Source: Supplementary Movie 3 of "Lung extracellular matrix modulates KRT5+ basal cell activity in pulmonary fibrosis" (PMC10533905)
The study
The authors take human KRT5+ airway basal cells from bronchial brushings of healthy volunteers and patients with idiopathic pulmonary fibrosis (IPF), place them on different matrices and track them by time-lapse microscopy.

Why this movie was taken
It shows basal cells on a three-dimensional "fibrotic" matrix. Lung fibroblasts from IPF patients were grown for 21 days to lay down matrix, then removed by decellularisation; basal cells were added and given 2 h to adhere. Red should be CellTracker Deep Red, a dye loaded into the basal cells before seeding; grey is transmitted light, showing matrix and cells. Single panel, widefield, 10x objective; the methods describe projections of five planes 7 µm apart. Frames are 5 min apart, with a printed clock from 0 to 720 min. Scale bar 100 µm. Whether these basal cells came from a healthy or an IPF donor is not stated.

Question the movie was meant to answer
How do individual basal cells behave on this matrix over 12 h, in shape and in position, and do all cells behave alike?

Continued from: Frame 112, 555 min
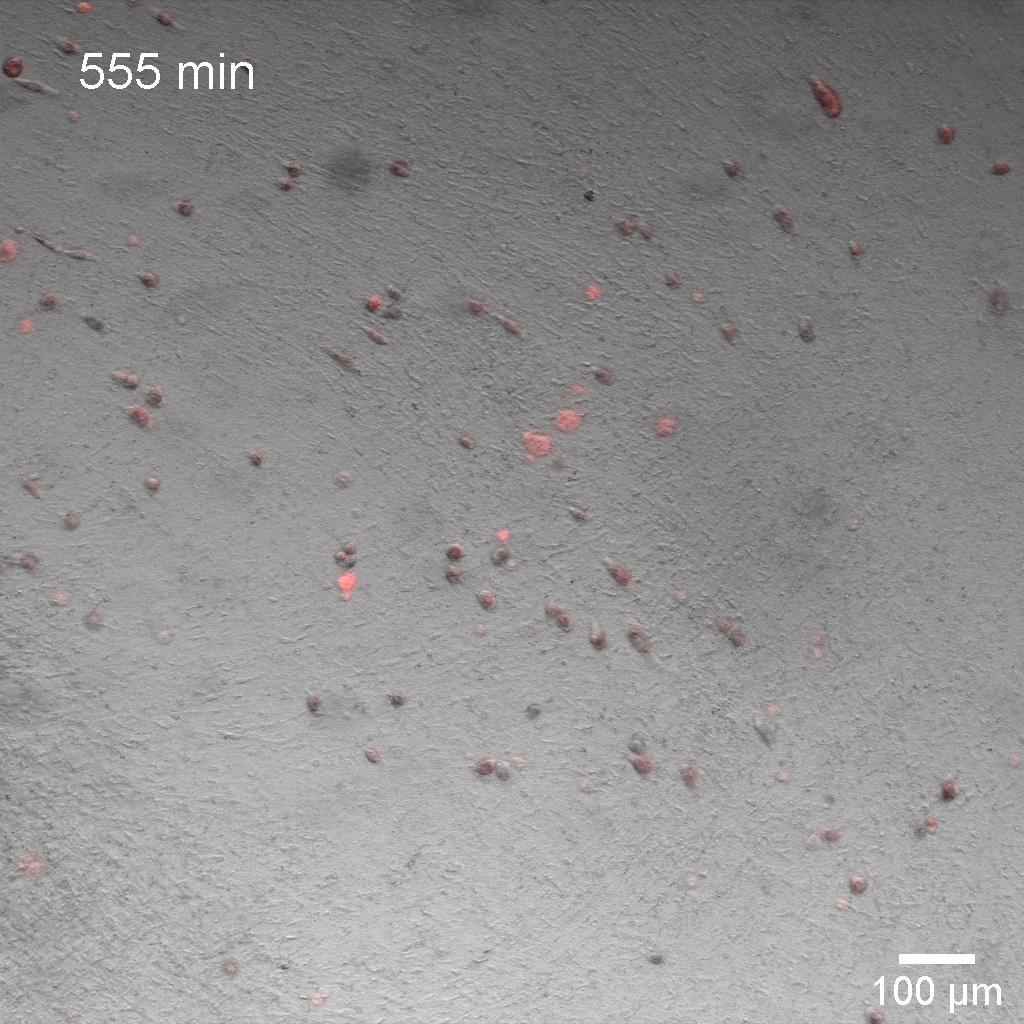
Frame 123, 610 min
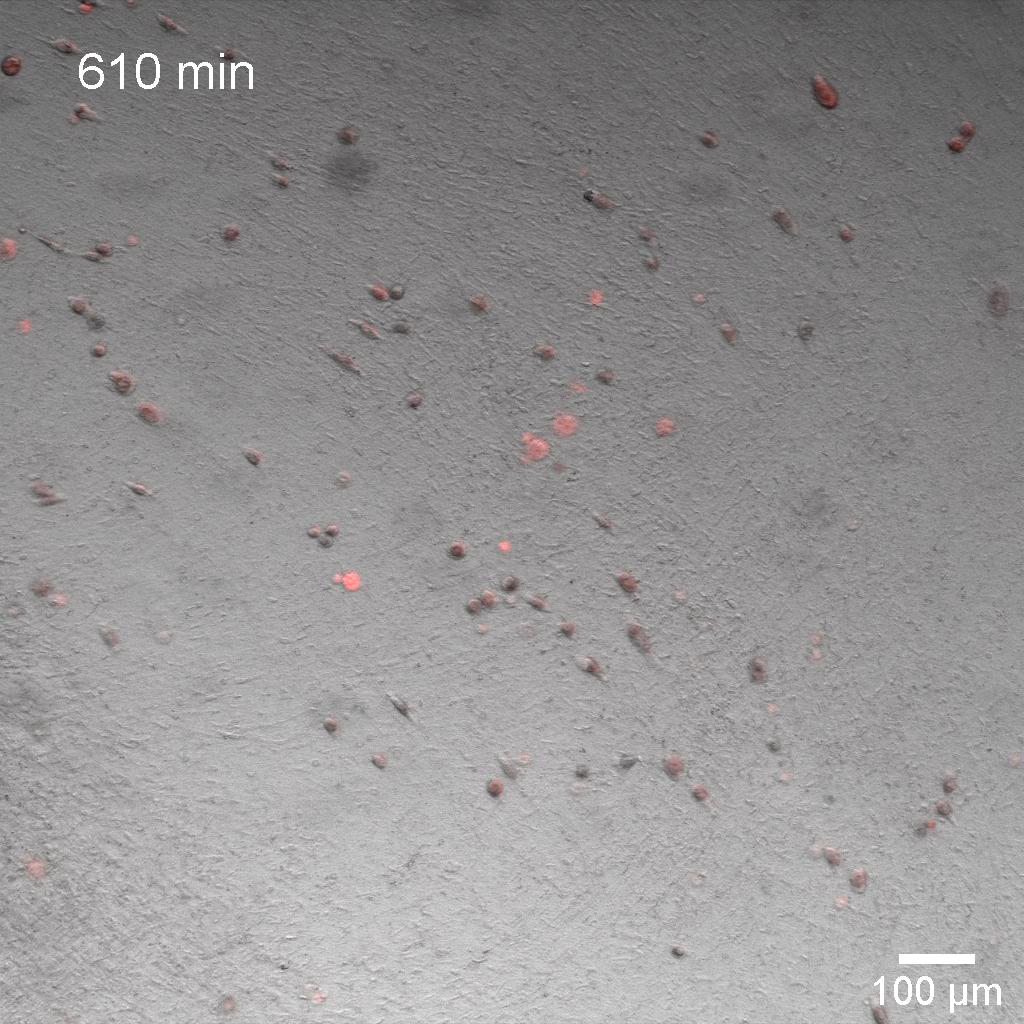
The motile basal cells keep leaving and joining partners, but one small group holds. The two probable daughters and the immigrant shift about 30 µm toward the upper left, rearranging yet staying close. This tempers my view that contacts leave no lasting islands; adhesion or shared tracks could explain it.

Elsewhere contacts turn over. Below mid-field, two cells crawl about 40–50 µm to a resident and gather around it, while a neighbouring pair separates after 590 min. At upper right, two cells approach head-on and touch by about 600 min. Opposed headings along the grain persist: near the top, one cell goes about 80 µm to the upper left and another about 70 µm to the lower right.

Shape remains separable from travel. A weakly labelled, rounded cell covers about 105 µm (nearly 2 µm/min), while another lengthens into a spindle almost in place. The upper-right spindle shortens further into an ovoid. The lower-left lobed body swings its small lobe between 600 and 610 min, again without travelling.

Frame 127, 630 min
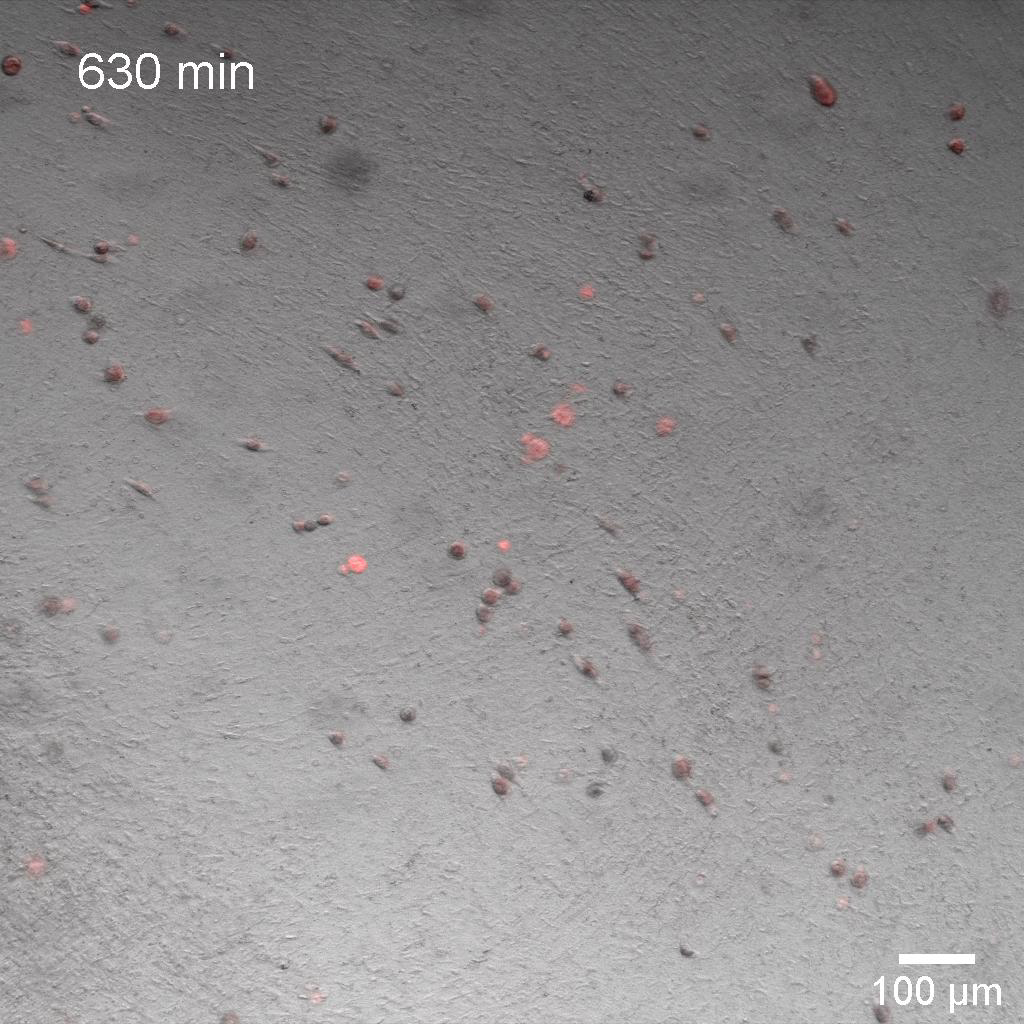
The motile basal cells keep forming and losing contacts as they crawl. Below mid-field, a spindle crawls about 38 µm toward the upper left (nearly 2 µm/min), rounds up and docks by 625 min, making a touching chain of four cells. At upper right, the pair that met head-on by 600 min is apart again, because one cell moves about 25 µm away while its partner stays. The probable daughters and the immigrant shift about 20 µm to the upper left and rearrange from a triangle into a line without separating, so this group remains unusually cohesive.

A lone spindle below them rounds up almost in place by 625 min; retraction is likely, though mitotic rounding is possible.

The lower-left lobed body creeps about 20 µm upward while its small lobe makes nearly a full clockwise turn. The sense matches 285–295 and 340 min, favouring active rotation, perhaps by a small circling cell or carried-over cilia, although 5 min sampling could disguise the direction.

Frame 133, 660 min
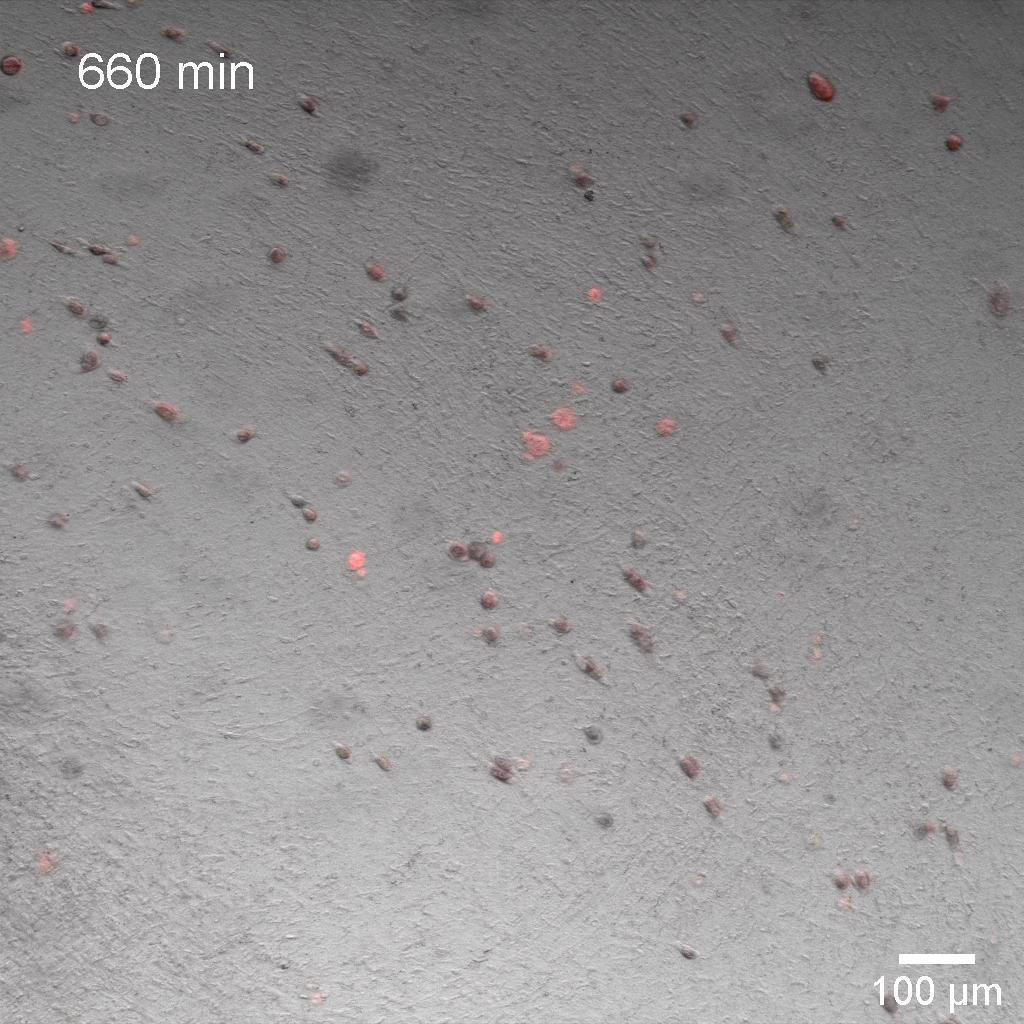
The motile basal cells now break up more groups than they build, and I was too confident in calling the probable daughters and their immigrant unusually cohesive. By 640–645 min one daughter has dropped away, ending roughly 40 µm below, while its sister travels on with the weakly labelled immigrant. The sisters part about 170 min after their division, so kinship does not decide which contact lasts.

The touching chain of four also splits. Its upper two cells travel together about 45–50 µm to the upper left and dock on a resident by 660 min, while the lowest backs away about 30 µm and the cell between stays. At the left, a pair separates at nearly equal speed (about 1 µm/min) in opposite directions along the common diagonal axis, and two rounded, weakly labelled cells below mid-field do likewise. This fits contact repulsion along shared tracks, but the travelling pairs show that contact does not always repel.

Right of these, the sisters probably born around 220 min, overlapping as one compact body since about 605 min, draw apart again after 645 min; no new division is needed. The lower-left lobed body turns its small lobe through about three quarters of a clockwise turn between 640 and 660 min without net travel. The upper-right cell remains an ovoid resident.

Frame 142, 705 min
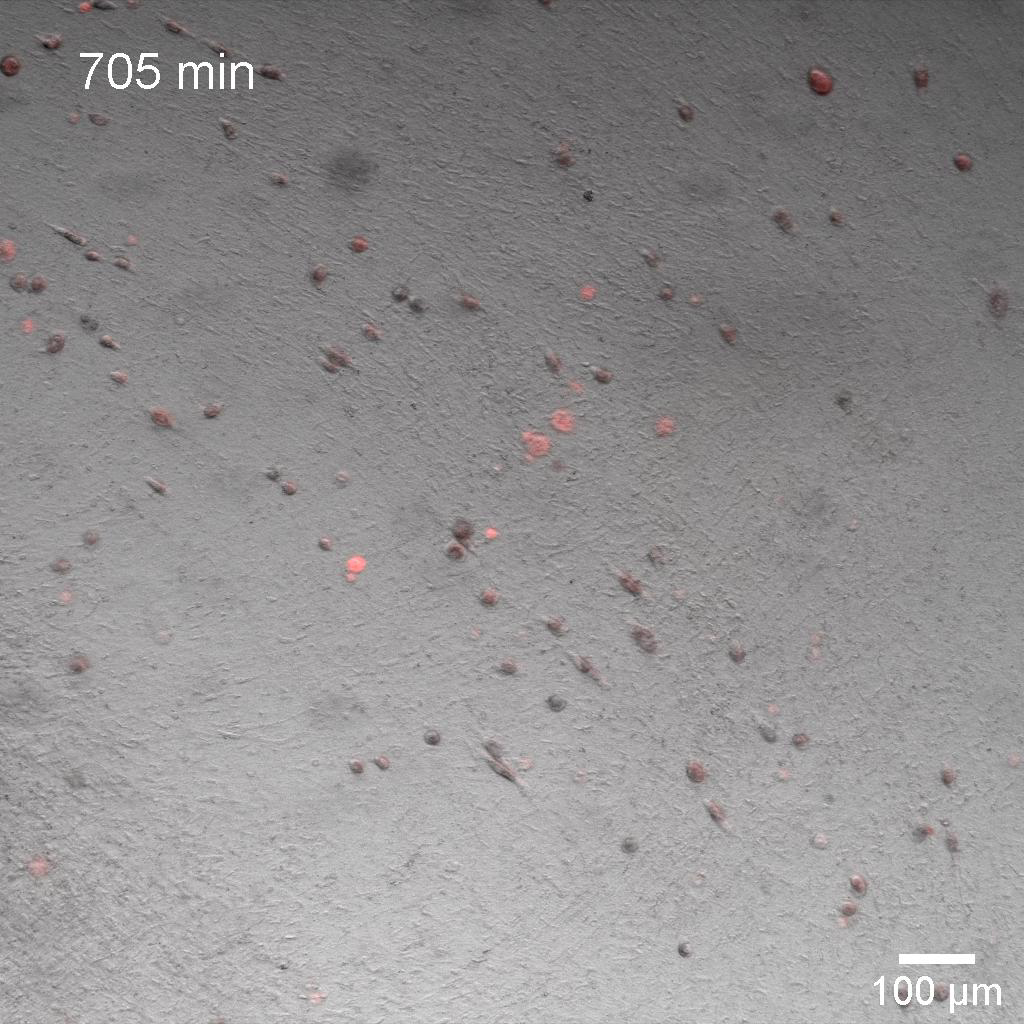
The motile basal cells keep their speed almost to the end of the 12 h, so neither fatigue nor settling into islands is evident on this matrix. Single crawlers still cover about 45–65 µm in 45 min (1–1.5 µm/min): near the top one goes to the upper left, while a weakly labelled cell right of centre goes to the lower right. Heading persists too, as the two rounded cells that parted below mid-field keep diverging and are now about 210 µm apart.

Separation again follows the common diagonal axis. Toward the lower right, the sisters that probably divided around 220 min complete their split: one moves about 40 µm to the upper left, the other about 70 µm to the lower right. They stayed close for some seven hours, so contact alone did not drive them apart. Yet the immigrant and the daughter it left with, above the lower-left lobed body, crawl nearly 50 µm together, leaving the other daughter behind, so cohesion seems pair-specific.

Parked cells stay plastic: one beside a dim resident below mid-field stretches from compact to a long spindle almost in place, while the upper-right ovoid becomes rounder.

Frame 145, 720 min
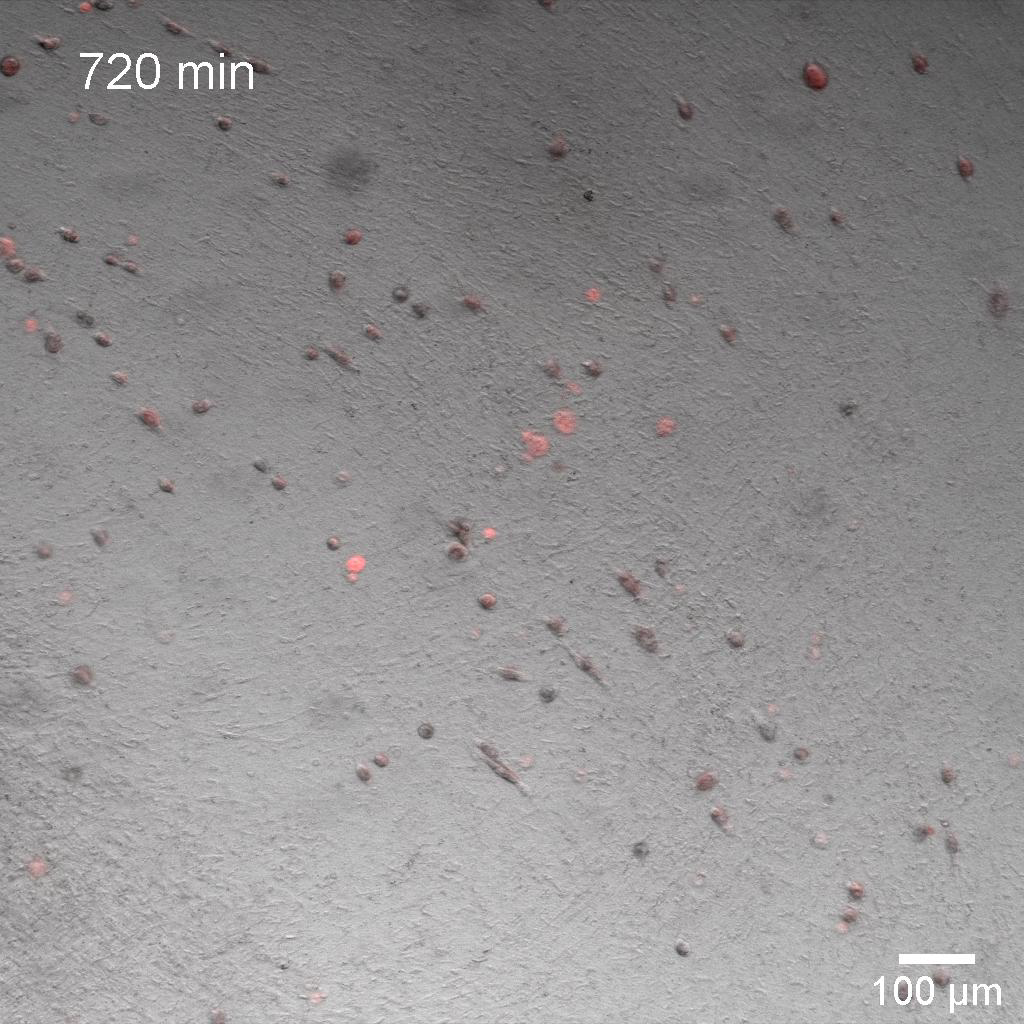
The basal cells finish the 12 h still individually motile: crawlers, residents and reversible shape changes persist, and no epithelial sheet has formed. The two diverging rounded cells below mid-field widen their gap from about 210 to 240 µm, so their opposite headings hold. The pair from the former trio moves nearly 20 µm together to the upper left, while its lost partner shifts about 11 µm to the right, again fitting pair-specific cohesion or a shared track.

Contacts still turn over. In the upper left, two cells meet end to end as a touching pair farther right separates by over 30 µm. A nearby spindle draws in its long tail almost in place, whereas a compact cell below mid-field lengthens along the grain, consistent with ongoing retraction and protrusion.

The upper-right ovoid and lobed bodies barely travel. Fibrotic matrix thus supports motility without imposing one behaviour; whether that differs on other matrices cannot be judged here.

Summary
Airway basal cells, 2 h after seeding on decellularised IPF-fibroblast matrix, begin mostly compact and single (0 min). Within 45 min some polarise and crawl, typically at 0.7–1.4 µm/min over half an hour and up to about 2 µm/min briefly, while neighbours stay put. The moving share rises from roughly 5% of tracked bodies in the first 3.5 h to 15–25% after about 400 min. Crawlers share a diagonal axis but travel both ways along it. Cells lengthen into spindles and round up again, with or without travel, consistent with cycles of protrusion and actomyosin retraction.

Cells also divide. Round cells become touching pairs at about 135, 140, 150 and 470 min, and probably at 220 and 330 min. Five followed sister pairs stay together for about 3–7 h before parting. Contacts between other cells form and usually break: a cluster on the diagonal chain assembles by about 180–195 min and loosens by 235 min, and a chain of four forms by 625 min and splits by 660 min. Crawling continues to 720 min, without a lasting sheet. A few bright bodies behave differently, jumping or rotating, and probably adhere weakly.

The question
The basal cells do not behave alike. Of 66 labelled bodies followed for at least 100 frames, 31 stayed within about a cell diameter and 24 went beyond 50 µm; fast cells are under-counted because their tracks break, and some residents may be debris. Shape does not predict travel. The large upper-right spindle is elongated until about 500 min, an ovoid by 555 min and nearly round at 720 min, yet its centre moves only about 50 µm. Some bright, granular residents near mid-field and at the left edge hold position throughout; some may be dead or poorly attached, as viability was not measured.

The movie answers clearly that behaviour is heterogeneous, but only partly how individuals behave, because identities blur during contacts. It cannot show dependence on fibrotic matrix or donor.

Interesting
First, crawlers share an axis without sharing a heading (335, 400, 610 min). In the upper half, about 70% of larger displacements lie within 30° of the visible fibre grain, as contact guidance predicts. In the lower half they still share a diagonal axis, but the visible grain does not match it, so deeper fibres, or another cue, may set it. Oblique shading in transmitted light may also hide fibres. I am confident of the axis, less of its cause. Fibre imaging with automated tracking, aligned versus randomised matrix and integrin blockade would test it.

Second, several separations that look like contact repulsion are sister cells parting (355, 370, 470, 655 min), often in opposite directions. In HeLa cells, daughters that pull apart strongly abscise later (PMC9730121), but hours of joint travel suggests adhesion as well. Non-sister contacts also end by parting, passing (465 min) or co-travel (after 640 min, an immigrant leaves with one daughter). I am confident of the outcomes but not the mechanism; nuclear, midbody and E-cadherin reporters, with junction perturbation, would help.

Third, the lower-left lobed body repeatedly turns its small lobe clockwise, often without travelling (285–295, 340, 610–630, 640–660 min). Of the clear 5 min turns, about 45 are clockwise and 3 are not, and the slower turns late in the movie make a sampling illusion unlikely. It might be a circling cell or a clump with carried-over cilia. Confidence in the direction is fair, in the cause low. Imaging every few seconds and staining for acetylated tubulin and KRT5 would distinguish these.

